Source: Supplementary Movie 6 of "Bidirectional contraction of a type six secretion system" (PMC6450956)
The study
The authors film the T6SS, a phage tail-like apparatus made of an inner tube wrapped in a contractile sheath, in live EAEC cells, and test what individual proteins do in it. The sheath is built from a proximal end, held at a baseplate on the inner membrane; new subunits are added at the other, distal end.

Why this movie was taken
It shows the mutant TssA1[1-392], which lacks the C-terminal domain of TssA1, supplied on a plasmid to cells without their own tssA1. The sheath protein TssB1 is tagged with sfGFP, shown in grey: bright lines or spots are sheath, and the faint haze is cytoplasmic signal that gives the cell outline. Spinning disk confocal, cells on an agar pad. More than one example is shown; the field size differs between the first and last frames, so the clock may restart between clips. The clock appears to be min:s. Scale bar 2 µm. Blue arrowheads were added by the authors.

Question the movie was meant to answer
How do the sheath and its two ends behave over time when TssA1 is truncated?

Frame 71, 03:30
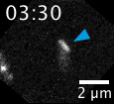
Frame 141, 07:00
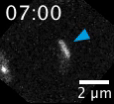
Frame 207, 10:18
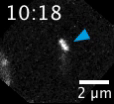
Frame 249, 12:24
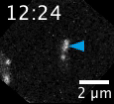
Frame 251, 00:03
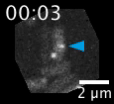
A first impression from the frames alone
The growing tip slides one way along the envelope and the sheath tilts after wall contact. The frames show the starting end staying put while the far end creeps along the opposite wall for minutes. The line lengthens and tilts until firing. Canonical EAEC sheaths described in the notes nearly stop and hold their angle. Loss of distal capture and stopping when the TssA1 C-terminal domain is missing is an inference. It resembles the TagA-less V. cholerae behaviour cited in the notes. In each cell the tip moves toward the side with more free cell length, which suggests growth against a wall under geometric constraint rather than random pivoting.

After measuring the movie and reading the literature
Growing weapon tip slides along the wall
In three of three marked bacteria carrying a shortened TssA1 protein, the spear-like secretion sheath kept growing after its tip met the opposite side of the cell, so the tip slid along the wall and the sheath leaned over until it fired, as the authors of the movie already report.

What is not tested comes first. The images are single planes, the clips were chosen by the authors, and the plasmid full-length control is described in the paper but not filmed in any movie I opened. The molecular cause cannot be read from this movie.

The type six sheath grows from a base on one side of the cell toward the other. In normal EAEC it stops on spanning the cell, waits, then contracts. With TssA1 lacking its C-terminal domain, 3 of 3 marked sheaths keep going. The base stays nearly still while the tip travels along the wall at 87, 179 and 100 nm/min. Reach across the cell hardly changes (0.58 to 0.56, 0.60 to 0.67, 0.71 to 0.69 um), yet length grows (0.79 to 1.32, 0.68 to 0.95, 0.72 to 0.88 um) and tilt rises (42 to 65, 27 to 45, 11 to 38 degrees). A straight rod between two walls predicts tilt within 1.5-4.9 degrees rms; a finished rod merely swinging would have lost reach. The tip moved forward in 27 of 28 half-minute steps. At contraction the tip end moved 0.39-0.62 um and the base end 0.01-0.12, so the base is the proximal end. A fourth, unmarked sheath also lengthens and tilts from 20 to 37 degrees.

Some measurements count against a clean picture. The first sheath was already tilted about 41 degrees at the wall. The third base drifts about 0.17 um. The first cell's haze may turn about 6 degrees the same way, late and in faint signal; the second turns the other way and the third shows no trend. Two of 4 wild-type sheaths still lengthen by 21-23 nm/min, close to the third mutant clip's 30, so length alone does not separate them. Tilt and tip travel do: wild type changes by at most 0.62 degrees and 12 nm per minute.

The best account is continued growth with weakened capture of the tip. The mechanics are seen; the cause is inferred from the paper's genetics and from Fig. 6, where truncated TssA1 loses TssM1 but keeps weaker TagA recruitment.

None of this is new. The paper says it in words, draws it in Fig. 5b, tabulates it in Fig. 5d, gives it a 'sliding' column in Supplementary Fig. 5, and repeats it in Fig. 7b. In V. cholerae, loss of TagA gives tilt and tip movement toward the pole. Only the rod fit and speeds are added. The suggested preference for the roomier side has one informative cell and is not kept.

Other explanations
1) Cell turning: in-plane turning measured at about 6 deg (same sense, clip 1), 8 deg (opposite sense, clip 2) and no trend (clip 3), too little for 23, 19 and 27 deg; roll out of plane not testable. About 3%.
2) Fixed-length pivot: came out against in 3 of 3, since reach did not fall as needed. About 1%.
3) Base drift or both ends sliding: base shifts 0.06, 0.06, 0.17 um; up to about a third of tip motion in clip 3. About 1% as main cause.
4) Ordinary wild-type behaviour: 0 of 4 wild-type sheaths tilt this way, but these carry native tssA1, not the plasmid. Below 1%; the paper's plasmid control agrees.
5) Tip prefers the side with more room: 3 of 3 in direction, but two start beside a pole where only one side is open, so 1 informative cell (about 19 vs 12 px). Undecided.

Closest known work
PMC6450956 (source; opened): same movie, strain and claim; left over are only an explicit rod fit and tip speeds.
PMC6745524 (opened, passages): V. cholerae delta-tagA; growth continues at the opposing membrane, 'causes the sheath to tilt and distal end to move toward the bacterial cell pole', then bending; differs in species, gene and bending.
PMC7545191 (opened, passages; abstract): V. cholerae tssA and tagA mutants, pole-to-pole sheaths; no sliding passage found in what I read.
Santin 2018 (E. coli TagA): not opened, not returned by search; known through a check as excess polymerisation, bending and breaking without tagA.

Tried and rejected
Fixed-length pivoting (reach stayed constant). Random wobble (27 of 28 half-minute steps forward). In-plane cell turning (weak test, short and faint haze regions). Growth rate tied to the falling free pool: haze fell 30 to 17 in clip 1 with no clear slowing of length growth (83, 67, 82 nm/min), bleaching uncontrolled, dropped. A stall in mid clip 3 (5 nm/min in length while tilt-side motion continued at 57 nm/min): length is insensitive at low tilt and the base drifts, dropped. Against a strictly static wild type: two length slopes of +21 and +23 nm/min, one of -16, and one tilt slope of -0.62 deg/min have intervals excluding zero, so wild type is nearly, not perfectly, still. Wild-type fits outside each sheath's life lock onto neighbours and were dropped. The wild-type scale used a 95 px bar estimated from the displayed frame, because bar detection failed; angles do not depend on it.

